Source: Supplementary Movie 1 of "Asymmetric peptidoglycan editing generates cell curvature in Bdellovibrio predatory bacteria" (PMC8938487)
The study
B. bacteriovorus is a small vibrioid predator that spends part of its life cycle in the periplasm of Gram-negative prey bacteria. The authors study Bd1075, a predicted cell-wall enzyme, by comparing the wild-type strain HD100, a bd1075 deletion mutant and a complemented mutant. They ask whether cell shape matters during encounters between single predators and prey.

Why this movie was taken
It is the wild-type example; Movies 2 and 3 show the mutant and the complemented strain. Attack-phase HD100 predators were mixed with stationary-phase E. coli S17-1 prey and placed at once on a thin 0.3% Ca/HEPES agarose pad. Images were taken with a 100x oil objective on an upright microscope. The file is a single small greyscale field; no fluorescent marker is described, and the exact contrast mode is not stated for the time-lapse. One frame per minute, 36 frames. Scale bar (white) 2 µm.

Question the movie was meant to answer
How does a wild-type predator interact with a prey cell over time, and how long does each stage of the encounter take?

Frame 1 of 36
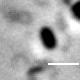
The central cell is almost certainly the *E. coli* prey: a plump, short rod about 1.5 µm long and 0.9 µm wide, as expected for a stationary-phase cell, with smooth ends. Its interior is recorded as solid black, so the state of its contents cannot be read. A second dense cell, probably also prey, lies partly outside the field. The slimmer, fainter body about 1 µm away, roughly 1 µm long and 0.4 µm wide, is the right size for an attack-phase *Bdellovibrio*, though nothing labels it and its curvature cannot be judged here.

From other work, the attack-phase predator swims with a polar flagellum and attaches by its opposite pole. It then opens a small port in the prey outer membrane and wall, squeezes into the periplasm and reseals the entry. Its enzymes trim peptidoglycan crosslinks, so the prey rounds into a bdelloplast in which the predator grows; *E. coli* prey begin to round shortly before entry, not only after it (PMC3276566). A curved predator must fit within that confined, curved space, which is why wild-type timing matters as the reference for the bd1075 mutant.

At the start, the system appears to be before attack. No predator is resolved on the central prey, and the prey remains rod-shaped, with no sign of rounding. A predator lying above or below it, or merged with its outline, cannot be excluded.

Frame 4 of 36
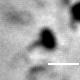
The prey is now being contacted by slender cells, almost certainly *Bdellovibrio*, but the contact does not yet look like a settled attachment. A thin body touches one flank of the prey at frame 2, the nearby pole at frame 3 and the opposite flank at frame 4. With one image per minute, this could be one predator shifting around the prey or different predators coming and going. In other work, early attachment is reversible, and the predator probably tests the outer membrane before committing to invasion, which requires type IV pili.

In frame 4 the predator meets the prey end-on, with about 1 µm of gently curved body outside, consistent with polar attachment and the vibrioid shape. The slim body seen earlier stays roughly in place, so it is not clearly the attacker. Another slender body now lies against the second prey. The central prey remains rod-shaped, so neither entry nor bdelloplast rounding is evident.

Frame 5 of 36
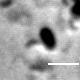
The predator now appears to be holding one site on the prey. A slender, curved body lies on the same flank, at nearly the same angle, as a minute earlier, whereas in the earlier frames the contact site changed every minute. This fits a predator starting to settle by one pole, although replacement by another cell between images cannot be excluded.

The attachment is not yet secure, or at least not clearly resolved. The dark join of frame 4 has faded to a faint grey bridge of roughly 0.2–0.3 µm between predator and prey. The predator may have backed off slightly while still tethered, perhaps by pili too thin to see here. However, brighter halos around both prey suggest a focus change, which could also hide the contact.

The shorter visible predator body is therefore not evidence of entry. The prey remains an elongated oval, about 1.7 times as long as wide against 1.8 at the start, so neither invasion nor bdelloplast rounding is visible.

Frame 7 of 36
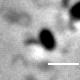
The predator now seems to have settled into stable attachment. It holds the same flank of the prey from frame 4 through frame 7, and the faint bridge of frame 5 darkens again into a continuous join. The earlier gap was therefore probably a focus effect or a brief loosening, not detachment. The predator's free end swings by roughly 20–30° while the contact stays put, as expected of a cell anchored by one pole and pivoting on it.

About 0.9–1 µm of predator still lies outside, so entry has not visibly begun. The prey is a little broader, about 1.5 times as long as wide against 1.7 at frame 5 in an equally sharp image, a change still too small to interpret alone. In other work, predators pause for minutes at this stage, when irreversible adhesion is established and the enzymes that open the entry port are probably being deployed; none of that is resolved here.

Another slender cell, probably a free predator, appears between the two prey only in frame 6, so unattached predators still seem to be moving while this one stays.

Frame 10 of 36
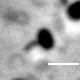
The predator stays committed to its attachment site: it holds the same flank of the prey in every image, now about six minutes after first contact there. Its curved body still projects about 0.9–1 µm, no shorter than before, so it shows no measurable entry. Its free end has swung again while the join held, supporting a firm polar anchor. The enzymes that open the wall are probably working at that hidden contact.

Other predators make only brief contacts. A second curved cell touches the opposite flank in frame 8 and is gone a minute later, which fits reversible attachment. In frame 9 one or more slender cells overlap or touch the attached predator's free end, then leave by frame 10 without dislodging it. The body beside the second prey also disappears as that prey shifts, so detachment and movement out of view cannot be separated.

The central prey is becoming shorter and broader, now about 1.35 times as long as wide against 1.5 at frame 7. The image is almost as sharp, so blur alone does not explain it. This could be the first loosening of the wall under the attached predator, though the change is still modest and the prey is far from round.

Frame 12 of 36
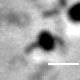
The first predator is still held at its port-opening site, about eight minutes after contact there, with no sign that it has begun to enter. Its curved body still projects roughly 0.9–1 µm from the same flank, and its join moves together with the prey as the whole field drifts slightly.

The prey still attracts other predators. A second curved cell, absent in frames 10 and 11, meets the opposite flank in frame 12, apparently by one end, while another slender cell lies near the second prey. Occupation of one site therefore does not prevent contact elsewhere. In other work, when two wild-type predators attach to one prey usually only one enters, and trimming of the prey wall by the first is thought to exclude the second (PMC3276566), so an uninvaded prey would probably still be open to attachment. One image cannot show whether this newcomer will stay or leave, as the frame 8 visitor did.

The prey continues to shorten and broaden, to about 1.2–1.3 times as long as wide. Softer focus and the two attached cells may exaggerate the width in frame 12, but the trend since frame 5 fits gradual wall loosening before any entry.

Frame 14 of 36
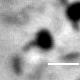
The first predator keeps its hold while the second one fails to commit, so the two show the contrast between stable and reversible attachment on a single prey. The newcomer stays on the opposite flank through frame 13, longer than the frame 8 visitor managed, but is gone by frame 14. Its adhesion probably never became irreversible. Two slender cells appear nearby in frame 14, one on each side of the prey. Either could be the departed visitor, but one image per minute cannot identify it.

About ten minutes after its contact began, the original predator still projects roughly 0.9–1 µm, so it shows no measurable entry. Any work on the port remains hidden at the join. The prey looks broader again, with a length only about 1.2 times its width. These are softer images, which probably add to the width, but the prey has been getting plumper since about frame 7, so part of the change is likely to be real.

The second prey has slender bodies at two places on its edge, one lying there since the start of the movie and one new. They are probably predators making contact, though their attachment is not resolved.

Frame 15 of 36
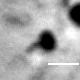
The first predator is still anchored but has not visibly entered, about eleven minutes after contact at this site. Predator and prey move together with the drifting field and the join holds. The curved body still projects roughly 0.9–1 µm, with little change in its angle. The delay probably reflects hidden work at the attached pole, where adhesion is secured and the outer membrane and wall are opened, but this interval does not reveal how far that has gone.

The surrounding predators remain mobile: both slender cells that lay free near the prey in frame 14 are gone a minute later, having swum away or left the focal plane. The slender body on the near side of the second prey is no longer seen, so that contact was probably also brief, while the one on its other side remains nearby.

The central prey is no broader than in frame 14, at about 1.2 times as long as wide in an equally soft image. It stays clearly plumper than the rod at the start, but is not a round bdelloplast.

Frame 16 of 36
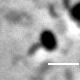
The first predator remains attached but outside, about twelve minutes after contact at this site. Its free end swings by roughly 15–20° while its pole stays on the same flank, so the anchor still behaves as a flexible pivot. This could reflect residual flagellar motion or passive movement. About 1 µm of curved body still projects, which gives no sign of entry. The join looks a little thinner and paler, but the sharper focus could explain that, and it recovered after similar fading at frame 5.

The prey's shape change is smaller than the soft images of frames 13–15 suggested, but it has not gone away. In this crisp image the prey is about 1.4 times as long as wide, against about 1.7 in the equally crisp frame 5, being both shorter and broader. Mild wall loosening before entry is therefore a reasonable reading, with blur accounting for the excess width of the preceding minutes.

Another curved cell, about 0.8 µm long and probably a free predator, appears on the side of the central prey nearer the second prey but touches neither. A slender body still lies against the second prey's far edge, consistent with a longer-lasting attachment there.

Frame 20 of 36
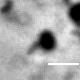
The first predator stays anchored outside the prey, about 16 minutes after contact at this site, but its contact region may be changing. The narrow join of frames 16–18 becomes broader and darker in frames 19 and 20, and the predator looks straighter. This could mean its pole is pressing more closely into the prey envelope as the port is prepared, but softer focus would also thicken the join. About 0.9–1 µm of body still projects, so entry is not measurable.

The prey becomes steadily less elongated, from about 1.4 to 1.2 times as long as wide between frames 16 and 20. The last image is soft, which exaggerates the effect, but the decline is already present in frames 17–19. Early wall softening is plausible: in other work the predator's crosslink-cutting enzymes act from outside, and *E. coli* begins to round on average about two minutes before entry (PMC3276566). A slight tilt of the rod could contribute.

The free predator of frame 16 is gone a minute later, and another slender cell appears near the second prey in frame 19, so unattached predators still move around. The slender body at that prey's far edge persists, supporting a longer-lasting attachment.

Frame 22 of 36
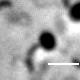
The first predator remains anchored outside the prey, about 18 minutes after contact at this site, and a second predator has probably touched its free end. The attached body projects about 1 µm in frame 21, but a continuous curved chain of roughly 2 µm extends from the prey in frame 22. Its outer half is denser and meets the inner half at a slight change in contrast, so two cells end to end is likelier than one predator doubling in length within a minute, especially as attack-phase cells do not grow. A similar contact at frame 9 was brief.

The join is narrow again in both crisp images, so its broadening at frames 19–20 was probably a focus effect. The prey's rounding is not: even in crisp focus it is now about 1.2 times as long as wide, against 1.4 in crisp frame 16 and 1.7 in crisp frame 5. The prey wall is therefore probably yielding while the predator is still outside, though the prey is not yet round and entry is not evident.

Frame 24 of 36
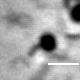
The first predator remains anchored with most or all of its body outside, about 20 minutes after contact at this site. The second predator at its free end has left by frame 23, leaving a single curved body of roughly 1 µm. This supports the two-cell reading of frame 22 and shows another transient contact that did not dislodge the anchored cell. The slightly shorter projection in frame 24 is within earlier variation, so entry is still not measurable. Any work on the port remains hidden at the join.

The prey goes on rounding while the predator is still outside, to about 1.1 times as long as wide in both frames. Focus is nearly as sharp as two minutes earlier, and the prey has gained width as well as lost length, which a rod merely tilting on end would not do. Loosening of its wall before entry is the likeliest cause, though the wall itself is not imaged.

In frame 24, a faint slender cell reaches close to the prey's nearby pole, possibly touching it, and another lies free between the two prey. The longer-lasting contact on the second prey persists.

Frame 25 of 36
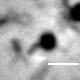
The first predator remains anchored and outside about 21 minutes after contact at this site, while the prey has become almost round in outline. It is now about 1.2 by 1.15 µm, the end point so far of a shortening and widening that has run since about frame 7. Its imaged area has hardly changed, as expected if a loosened wall lets the same contents settle into a rounder shape. This resembles the start of bdelloplast formation before entry, although nothing reports the wall or the enzymes directly. The predator's curved body still projects about 0.85–0.95 µm, unchanged from a minute earlier, so entry is not measurable.

Other predators remain transient. The faint cell near the prey's pole is gone, so any contact there was brief. The slender cell between the two prey has also left its place, while new grey material borders the second prey, possibly a predator touching it. A free cell about 0.8 µm long appears beyond the anchored predator's outer end without touching it.

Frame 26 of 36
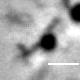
The prey is now contacted by two predators at separate sites, which suggests that the long-held first attachment has not closed its surface to others. The first predator stays anchored on the same flank, about 22 minutes after contact there. A second slender, slightly curved cell, about 1 µm long, now meets the pole facing the second prey, apparently by one end. It was absent a minute earlier, so this could be either a brief test or the start of firmer adhesion.

The free cell of frame 25 has probably reached the first predator's outer end, making a hooked shape. This overlap hides that end, but the inner body still projects about 0.9–1 µm, so entry is not measurable.

The prey keeps the nearly round outline of frame 25, about 1.1 times as long as wide, so its rounding has lasted rather than reversed and precedes any visible entry. The second contact cannot be its cause, having come after the change. The grey material beside the second prey is gone, while its far-edge contact persists.

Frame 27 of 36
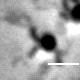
The prey is now surrounded by predators, but the long-held one has probably kept its place. Two slender cells converge near the original site: a dense, strongly curved one of about 1 µm with a continuous join, and a paler, straighter one whose inner end reaches the prey only through a faint bridge. The paler body lies almost exactly where the anchored predator lay, with the same tone and length. The curved one is about twice as dark and joins the prey roughly 40° farther round its outline. It is therefore more likely a newcomer, perhaps the visitor from the outer end. The strong halo in this image probably fades the anchored cell's join, as at frame 5. An exchange between images cannot be ruled out, and neither cell shows entry.

The predator at the pole facing the second prey has left, so that contact was brief, while another slender cell now reaches the opposite flank. More slender bodies also crowd the second prey.

The central prey stays compact and nearly round, its outline slightly distorted by the contacting cells, so the rounding that preceded this crowding holds.

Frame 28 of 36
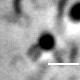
The original attachment site is still occupied, so the hold there has probably survived the crowding of frame 27. A dark join persists on the same flank, about 24 minutes after contact began, and a fan-shaped grey body of roughly 0.9–1 µm spreads from it. One side of the fan lies along the anchored predator's usual line, and the other about 25° away. This could be two cells overlapping, or one anchored predator swinging on its pole during the exposure. The blur prevents a measurement of entry.

The strongly curved cell is gone from its position. It may have swung into the fan or detached; a dense slender cell farther out, absent a minute earlier, could be that cell. The body by the opposite flank is paler and its link to the prey unclear, so that contact may be loosening, while another free cell appears beyond it.

The prey stays almost round in outline, with a length less than 1.1 times its width. A tilted rod would look short but would not have gained width, so wall loosening before entry remains the better reading.

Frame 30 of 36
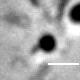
The attached predator may now be starting to enter the prey, about 26 minutes after contact at this site. The fan seen at frame 28 resolves in frame 29 into a curved body of about 1.1 µm with a paler extension at its outer end, possibly another cell. By frame 30 only about 0.6–0.75 µm projects, the shortest clear projection since the join became stable, and the join is still dark and on the same flank. If the leading pole has passed through the port, part of the body would now lie in the periplasm. One image cannot prove this: the predator could be tilting out of focus, or an overlapping visitor could have left. Continuous occupancy by the original predator is likely, since a body has lain along the same line in every image, but an exchange around frame 27 is not excluded.

The cells near the opposite flank have largely gone by frame 29, so contact there was again brief, while a slender body persists beside the second prey. The central prey reaches its roundest outline in frames 29 and 30, about 1.2 by 1.1 µm and only some 5% longer than wide, in crisp images. Rounding has thus come before or with the first sign of entry, as other work reports for *E. coli* (PMC3276566), though here it built up over about 20 minutes.

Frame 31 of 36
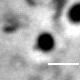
The attached predator is probably now well into entering the prey, about 27 minutes after contact began at this site. Its projecting body has shortened for a second minute, from about 0.7 µm to a blunt stub of roughly 0.3 µm on the same flank. This strengthens the tentative entry reading at frame 30: most of the cell would now have squeezed through the port into the periplasm, at roughly 0.4 µm per minute after a much longer attached phase. Retraction of type IV pili was long suspected of pulling the predator in, but tomography has not supported that (PMC10482364), and nothing here shows what drives the movement.

A dense, bent cell has appeared well away from the prey. It could be the attacker detached, but the stub remaining at the entry site makes a new arrival likelier. Tilting could also shorten the projection.

The prey remains nearly round, about 1.1 times as long as wide, so the predator is passing into a cell whose wall has probably already been loosened. A slender body still lies beside the second prey.

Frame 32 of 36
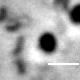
The predator has probably finished entering and now lies inside the prey's periplasm, about 28 minutes after contact began at this site. The roughly 0.3 µm stub is gone and the prey's flank is smooth, ending a stepwise shortening from about 1 µm to 0.7, 0.3 and then nothing. That puts visible entry at about three minutes, after a far longer attached phase, so opening the port and preparing to enter probably take most of the time. Other wild-type attacks on *E. coli* took about 27 minutes in all, with 4.4 minutes of entry (PMC3276566). The prey is recorded as solid black, which hides any predator inside, and resealing of the port is not resolved.

Late detachment remains possible, since two slender cells, absent a minute earlier, now lie about 1 µm away. The stepwise loss at one site favours entry, however, and these are more likely new arrivals. The bent cell of frame 31 stays in place relative to the prey.

As the stub disappears the prey turns slightly oval, about 1.35 by 1.1 µm, after being nearly round at frame 30. The predator's body may be stretching an already loosened wall from within, or the prey may have settled at a new angle.

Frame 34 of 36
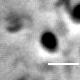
The invaded prey now appears quiet on the outside, which supports the predator having settled in its periplasm. Its flank stays smooth at the old attachment site for a second and third image, so the disappearance at frame 32 was not a momentary tilt or focus loss. Detachment is still not excluded: both slender cells that lay about 1 µm away have left that place by frame 33, and either could have been the attacker swimming off.

The prey has lost some of the roundness it reached just before entry. It is now an oval about 1.3 times as long as wide, yet still shorter and broader than the rod of frame 1, so its remodelling has only partly reversed. A predator about 1 µm long, pressed into the periplasm of a softened cell this small, could draw it out into an oval; a change of tilt is the main alternative. The complemented strain's companion movie shows the same sequence, with near-round prey turning slightly oval as the predator goes in, which favours a cause linked to entry.

No predator is clearly attached to this prey, whereas slender bodies still touch the second one. That would fit exclusion after entry, but two further images are too few to tell it from chance. Faint grey material between the prey may be an out-of-focus predator.

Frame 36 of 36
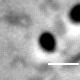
The probably invaded prey stays closed and quiet to the end of the movie, which fits a predator now settled in its periplasm. Its old attachment flank has been smooth for five images, four minutes after the stub vanished, and no predator has replaced it. It holds an oval shape of about 1.35 by 1.05 µm, some 1.3 times as long as wide: less round than just before entry, but still plumper than the rod of frame 1. Further wall trimming and early digestion of prey contents could be under way, but neither is visible.

The second prey also loses its slender contacts by frame 35, including the body that had lain at its far edge since the start, so the contrast suggested at frame 34 no longer supports exclusion. Whether that long-lasting cell left or entered cannot be seen. The bent cell fades by frame 36, having moved away or out of focus, while another slender cell appears at a distance.

For the wild type, the best reading is about 25 minutes attached, during which the prey rounded, then about three minutes of visible entry. Both depend on the original predator having kept its site through the crowding of frame 27, which its unchanged position makes likely, and late detachment cannot be fully excluded.

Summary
*Bdellovibrio* invades by finding a prey cell, anchoring one pole, opening a small port in the envelope and squeezing into the periplasm, as known from other work. Here, slender predators touched changing sites on the central prey until one held a single flank from frame 4 (about 3 min). Its curved body, about 1 µm long, stayed outside and pivoted on a fixed contact for roughly 25 minutes, while other predators came and went. Meanwhile the prey gradually rounded, from about 1.8 times as long as wide at frame 1 to 1.4 at frame 16, 1.2 at frame 22 and 1.05 at frames 29–30. It gained width as it lost length, which fits loosening of its wall before entry. Several predators crowded the site at frames 27–28, but a body of unchanged tone stayed on the anchored cell's line, so it probably kept its place. The projection then shortened from about 1.1 µm (frame 29) to 0.7 (frame 30) and 0.3 (frame 31), and was gone by frame 32. This is best read as entry taking about three minutes. The flank stayed smooth through frame 36. As the predator went in, the prey became oval again, about 1.3 times as long as wide. The port, its resealing and the internal predator were not resolved.

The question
The movie answers the question for one encounter. Brief exploratory contacts (frames 2–4) give way to prolonged attachment with prey rounding (frames 4–29, about 25 minutes), then probable entry (frames 29–32, about three minutes), and the prey remains free of external predators at the old site (frames 32–36). Published wild-type attacks on *E. coli* averaged 27.4 minutes overall and 4.4 minutes for entry (PMC3276566), so this timing is typical. The stepwise shortening at frames 30–32 is the main evidence for entry. Late detachment is not excluded, and the attachment time assumes the same predator kept its site through frames 27–28. Bdelloplast maturation, growth and exit are not shown. One encounter gives no wild-type average and cannot by itself show that curvature affects timing; that requires many wild-type, mutant and complemented encounters.

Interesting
First, the prey rounded progressively over about 20 minutes while the predator was still outside, whereas in other work obvious rounding of *E. coli* began on average only about two minutes before entry (PMC3276566). Endopeptidases secreted from the attached pole may act slowly from early attachment. Focus does not explain the trend, which holds among equally sharp images, and tilt would not widen a rod. No unattacked prey is fully in view, so an effect of the pad is not excluded. Confidence is moderate. Measuring unattacked prey on the same pad, and prey attacked by endopeptidase mutants, would test this.

Second, the prey turned from nearly round to oval as the predator entered (ratio 1.05 at frame 30, 1.3 at frame 33), and the complemented strain's movie shows the same. A stiff predator may stretch the softened prey from within, or the prey may tilt. Confidence is low to moderate. Three-dimensional imaging of prey with labelled walls and a fluorescent predator would separate these.

Third, other predators touched the occupied prey briefly (frames 8, 12–13 and 26) and seemed to meet the anchored predator's free end (frames 9, 22 and 26). Attachment alone probably does not exclude rivals, and the end contacts could be chance crowding or adhesion. Confidence is moderate for the contacts, low for adhesion. Predators in two fluorescent labels, imaged every few seconds, could compare contact lifetimes before and after entry with random encounters.

